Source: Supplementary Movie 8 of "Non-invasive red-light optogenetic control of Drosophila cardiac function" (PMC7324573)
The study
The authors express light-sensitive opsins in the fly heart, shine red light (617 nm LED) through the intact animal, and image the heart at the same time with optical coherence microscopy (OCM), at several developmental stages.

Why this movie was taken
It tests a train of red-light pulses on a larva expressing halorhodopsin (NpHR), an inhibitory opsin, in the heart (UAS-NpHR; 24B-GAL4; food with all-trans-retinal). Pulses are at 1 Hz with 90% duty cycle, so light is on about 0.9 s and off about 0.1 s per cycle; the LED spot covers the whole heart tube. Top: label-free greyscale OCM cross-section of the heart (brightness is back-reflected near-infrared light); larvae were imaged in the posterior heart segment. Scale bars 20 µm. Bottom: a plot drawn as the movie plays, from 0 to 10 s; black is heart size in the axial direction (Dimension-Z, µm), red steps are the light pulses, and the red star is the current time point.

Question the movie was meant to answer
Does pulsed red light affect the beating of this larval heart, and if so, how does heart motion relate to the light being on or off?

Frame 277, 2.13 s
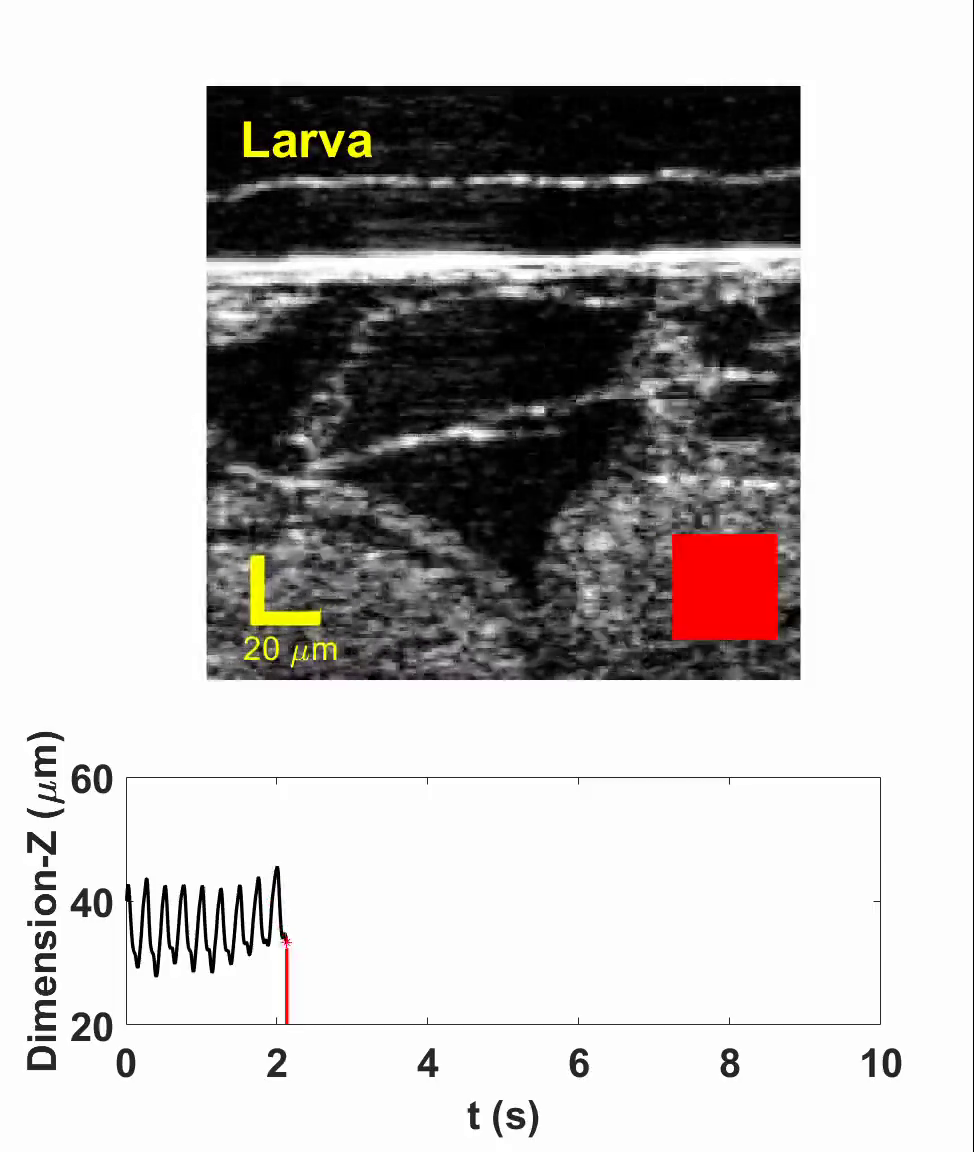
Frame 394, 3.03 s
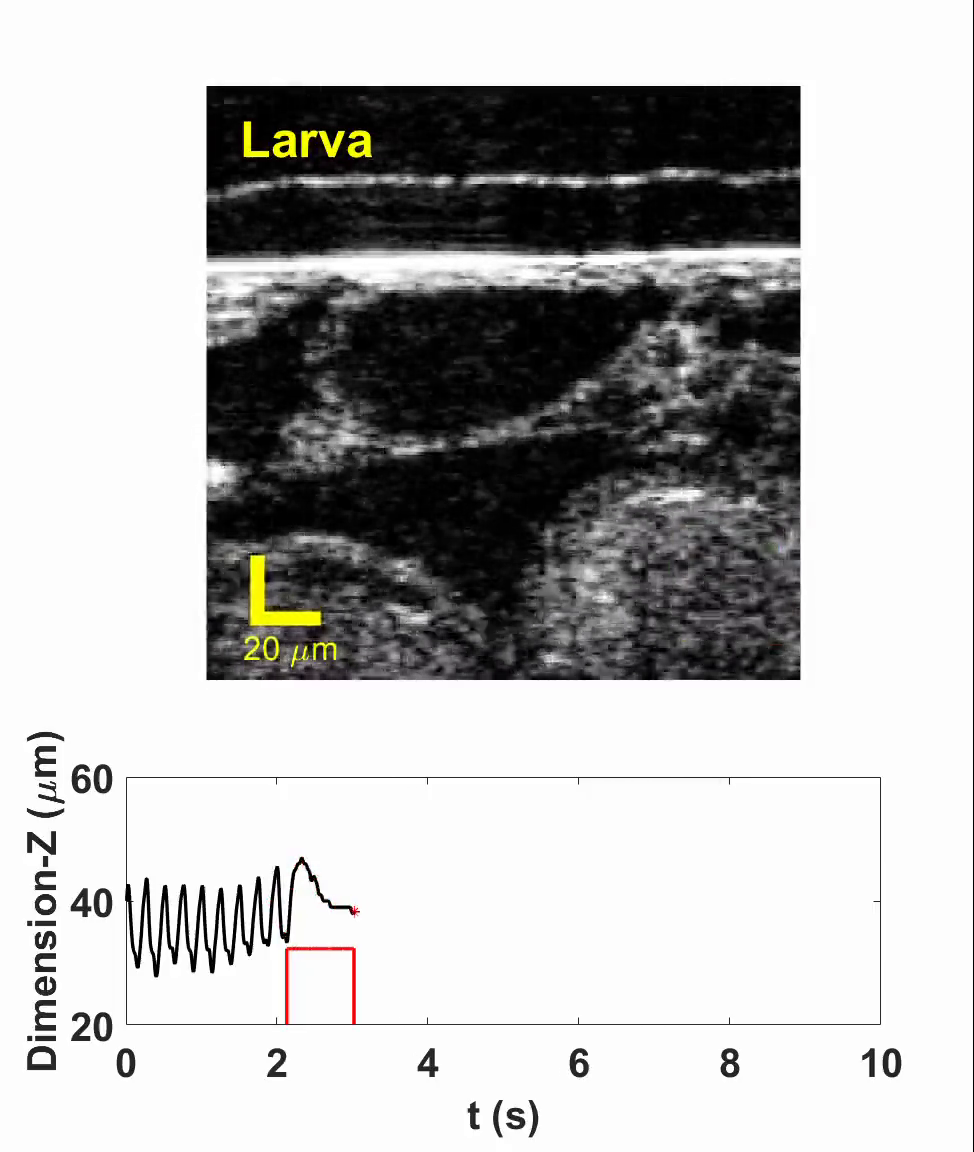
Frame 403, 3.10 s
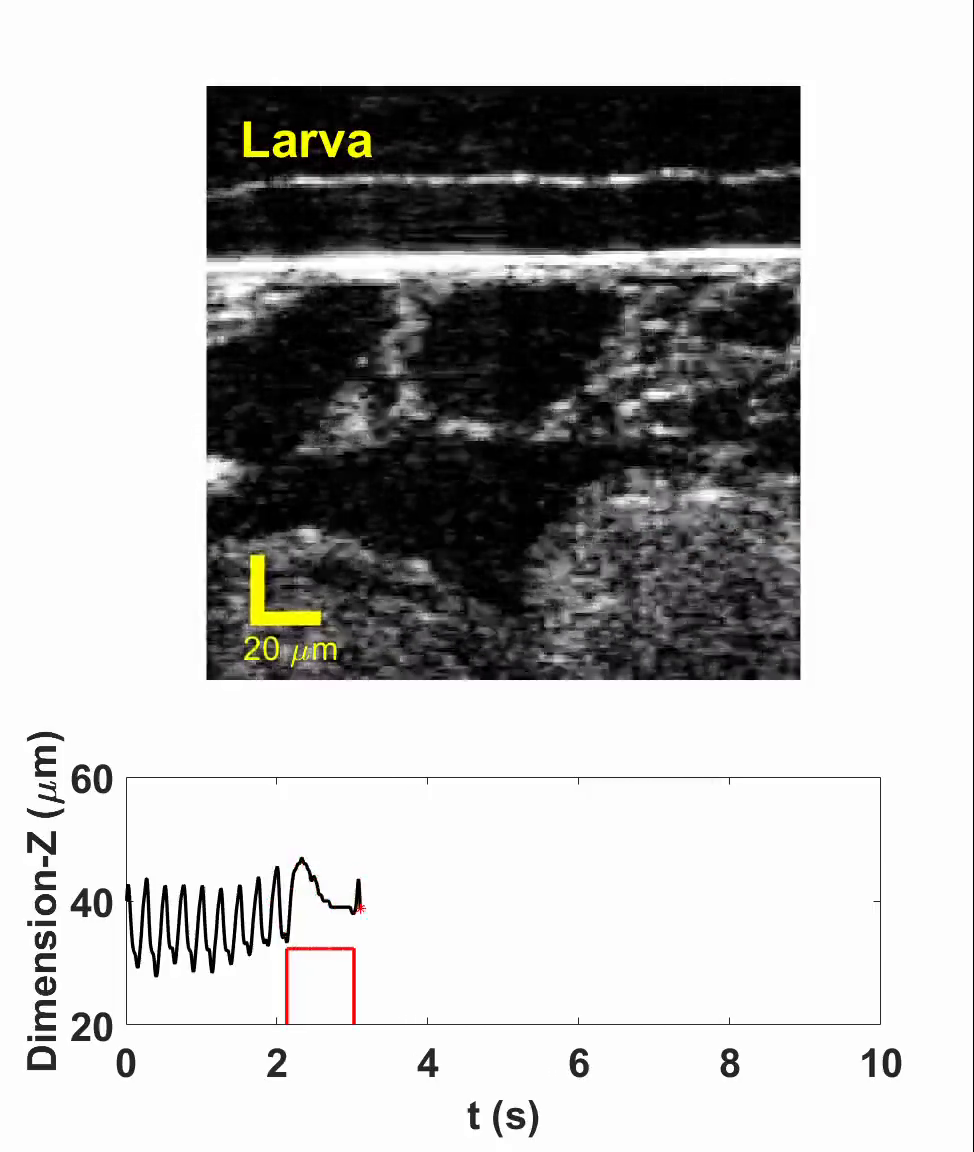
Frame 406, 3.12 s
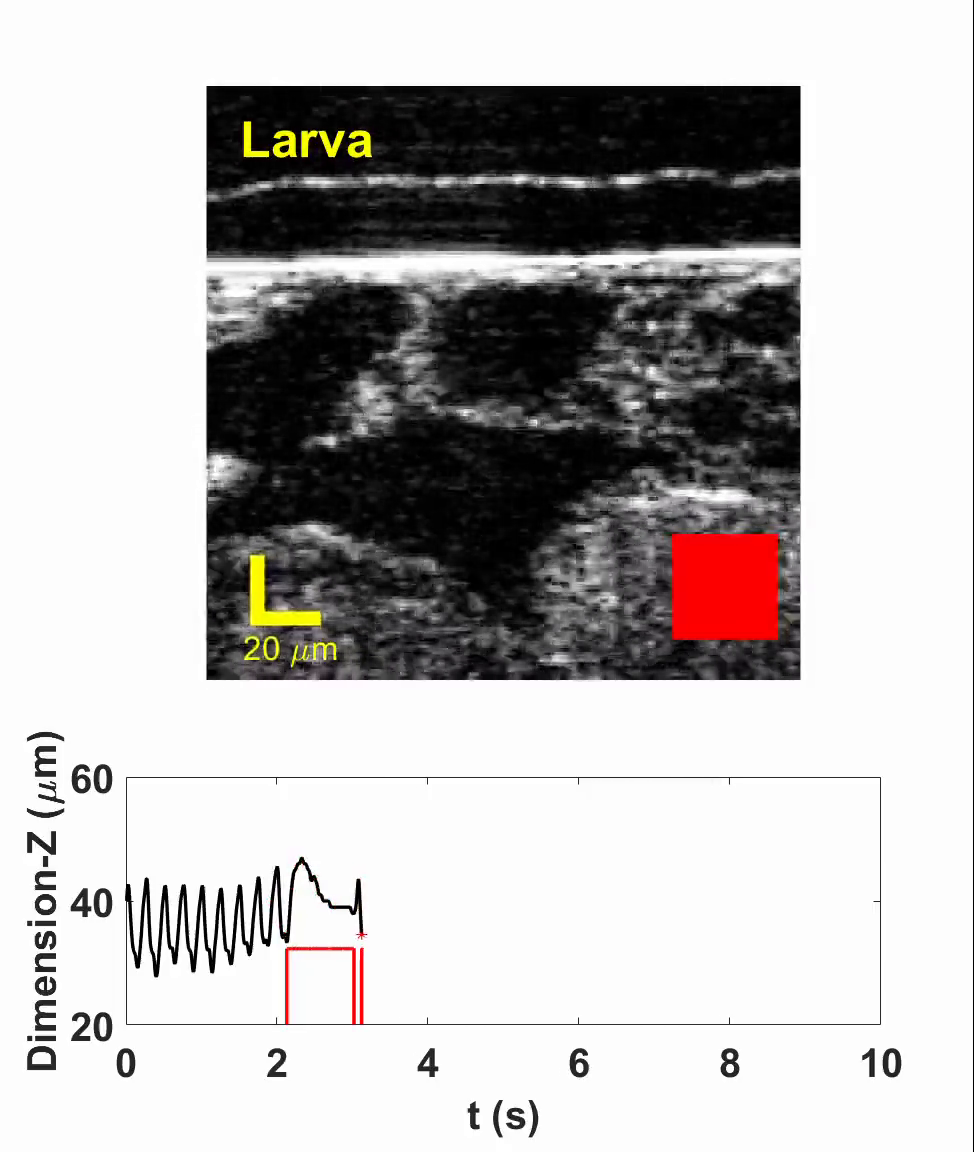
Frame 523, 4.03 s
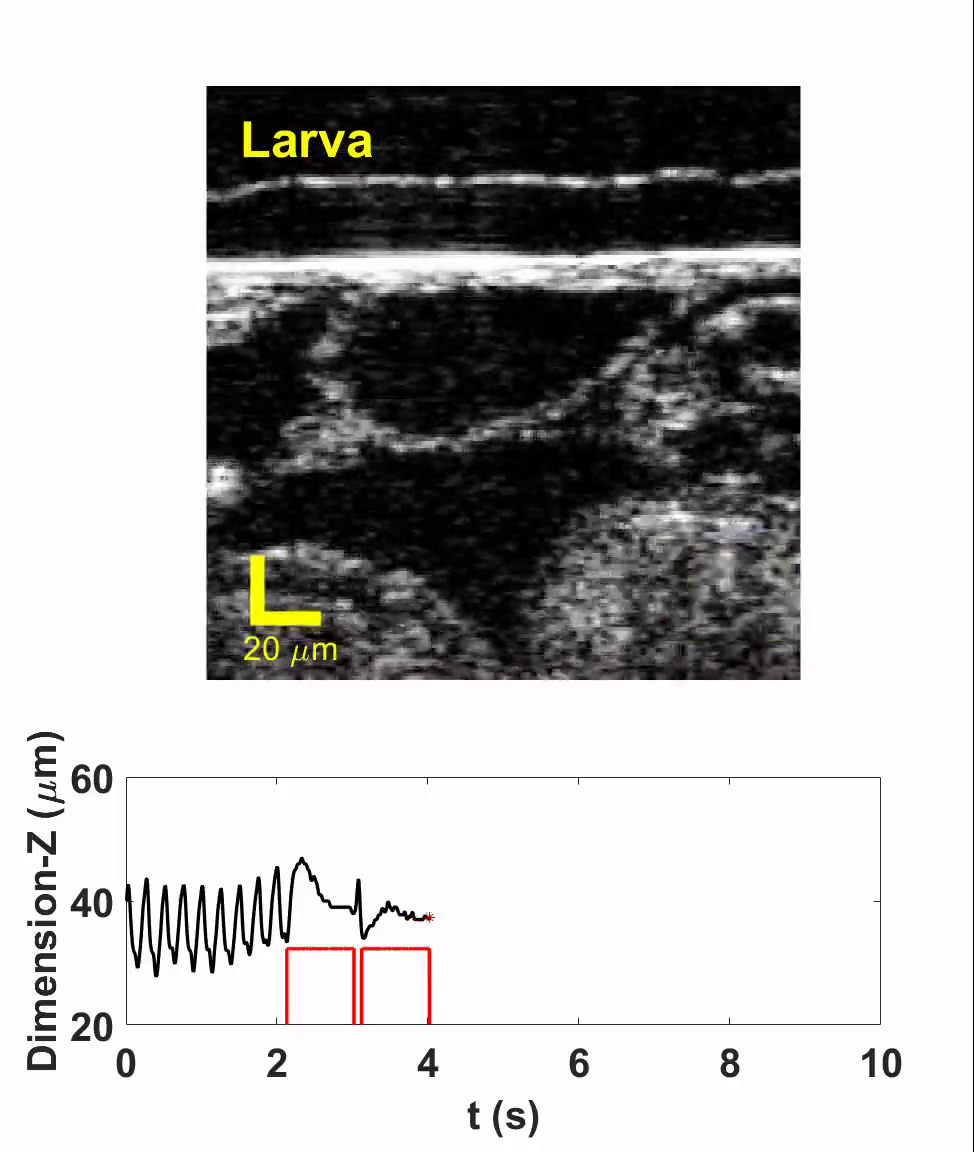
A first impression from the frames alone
A second, slower light effect: the heart's suspension seems to go slack under light and retighten only about 0.3-0.4 s after the train. Seen: in dark diastole the ventral wall is a thin, straight, bright, oblique line drawn to a sharp corner (0.00, 1.14, 1.48 s). It is still taut at 2.28 s, about 0.15 s into the light. By 2.57 s it is curved and dimmer, with a granular mass bunched at the corner, while axial size sags from about 47 to 39 µm. This form persists through all the pulses, and the 0.1 s gaps do not restore it even though the cardiomyocytes fire within 0.05 s. The granular mass is still beside the heart at 7.14 s, reduced to an isolated bright spot at 7.29 s, and the taut oblique wall is back by 7.42 s. Inference: alary or associated muscle also carries the opsin (24B drives widely in mesoderm), loses tension over a few tenths of a second and recovers more slowly than the heart. Normal diastolic shape would then depend on continuing alary tension, and arrest size would not be set by the heart alone.

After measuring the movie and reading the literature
Light also shifts tissue around the arrested heart
In both halorhodopsin larvae examined, when red light stops the heart its underside changes shape and nearby organs shift in the same half second or so; the cause is untested, and relaxation of other opsin-bearing muscle is somewhat likelier than slack heart ligaments.

Said first: the tests that would settle the cause (heart-only or muscle-only opsin, alary label or cut, a whole-body view, an illuminated larva without opsin) are not in these movies. What follows is a seen change with an inferred cause, from two larvae with one train or pulse each.

The first reader saw something real. The ventral wall is still straight and bright 0.2 s into the light, then dims at 2.36 s; a granular mass builds at the corner by 2.57 s while the section shrinks. The form lasts through the train although the heart fires in each gap. After the train the heart resumes within about 0.1 s, but the bright oblique wall returns only at 7.43-7.48 s.

Two corrections matter. A straight wall belongs to the filling phase of a dark beat, which then rounds, and fitted curvature did not separate light from dark. And the change is not confined to the suspension: deep-tissue similarity falls from 0.80 to 0.38 in the first pulse and recovers to about 0.57 by 7.4 s, the left lobe travelling roughly 20 um and back under a stationary cuticle. This meets much of the reader's own refuting condition, a shift of section or posture.

The other NpHR larva, Movie 5, agrees at onset, with a deep step nearly four times its dark maximum, but its lobes rise rather than sink and show no prompt return. In the main movie the onset step exceeds dark wandering only at 0.9 s lag; its offset step is clearer. No pupa (0 of 3) shows comparable slackening by eye, yet the early pupae have marginal onset steps and larger offset steps (Movies 6, 9), so arrest and restart may move tissue by themselves. The beating ReaChR larva shows a small shift.

The likeliest cause, at about 55%, is opsin outside the heart. The nearest paper, PMC6789470, shows that the same driver and opsin stock hyperpolarise larval body-wall muscle, and halorhodopsin in motor neurons relaxes larvae. That relaxing muscle slides organs through the optical section is inference. Alary slackening stays possible because the wall changes about 0.1 s before the deep tissue, at one onset, and alary muscles constrain heart position; none was identified here.

The paper plots the falling arrested size in Fig. 4b and 4d and labels pericardial cells in 4a, without comment on shape or suspension in the passages read. Figs 1, 2, 3 and 5 were not opened because the call budget is spent. The modest lesson: arrest size in these two larvae may mix heart relaxation with a shift of body or section.

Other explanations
A. Alary or dorsal-diaphragm muscle selectively loses and slowly regains tension (first reader): about 15%. For: local change leads the deep change by about 0.1 s in 1 animal, 1 onset; alary muscles constrain larval heart position and lumen (PMC10822924). Against: whole field moves in 2 of 2; alary muscles are described as highly deformable, possibly passively; no alary fibre or opsin in one identified.
B. Arrest and restart of the heart alone (passive emptying, altered pressure, no longer tugging organs): about 20%. For: axial size also declines in arrest in the early pupa of Movie 6, about 125 to 105 um on its plot; deep steps at light-off in Movies 6 and 9. Against: deep lobe travels roughly 20 um in the main movie; the beating ReaChR heart also shows a small shift.
C. Spontaneous movement coinciding with light: about 6%. For: dark drift to 0.24 near 9.2 s, main onset not exceptional at short lag. Against: Movie 5 onset, main offset.
D. Light-evoked behaviour not due to the opsin: about 3%. Against: yellow light alone did not change larval behaviour; the 24B/+ larval M-mode shows no sag, though M-mode shows posture poorly.
E. Beat-phase, LED or display artefact: about 1%. Curvature is phase dependent, but brightness, mass and deep shift last seconds; no flooding or repeated frames.

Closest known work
Nearest: PMC6789470 (opened, passages): same driver and opsin stock (24B-Gal4 x #41752), larvae; light hyperpolarises body-wall and cardiac muscle and stops the heart. Differs: dissected pinned larvae, no heart shape or suspension in the passages read. Left as new: in intact larvae (2 of 2) the heart's outline and surrounding organs shift during arrest, with slow reversal seen in 1.
PMC3247229 (opened, passages): eNpHR in motor neurons relaxes the whole larva, retinal dependent; rebound contraction with motor-neuron but not Mhc-Gal4 drivers. No heart imaging in the passages read.
PMC10822924 (opened, passages; review): alary muscles constrain larval heart position and lumen and are extremely deformable; cutting them can collapse the chamber. No optogenetic test in the passages read.
PMC4758921 (opened, passages): 24B>ChR2 larval heart pacing, rate only.
PMC10710430 (not opened): OCM heart segmentation dataset.

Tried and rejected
Parabola-fit sag: rejected as a discriminator. First deep-change test: ROI partly including heart in other movies and few dark windows; replaced by a strip below, though in large hearts (Movies 5, 6) that fixed strip may still catch moving wall. Main-movie dark windows are few and autocorrelated, so maxima are descriptive, not a significance test. Right-lobe edge: noisy. Cuticle registration: lateral values unreliable because the band is nearly featureless along x. Times for Movies 5 and 6 are approximate: a check assumed 27.7 s, a check 31 s.

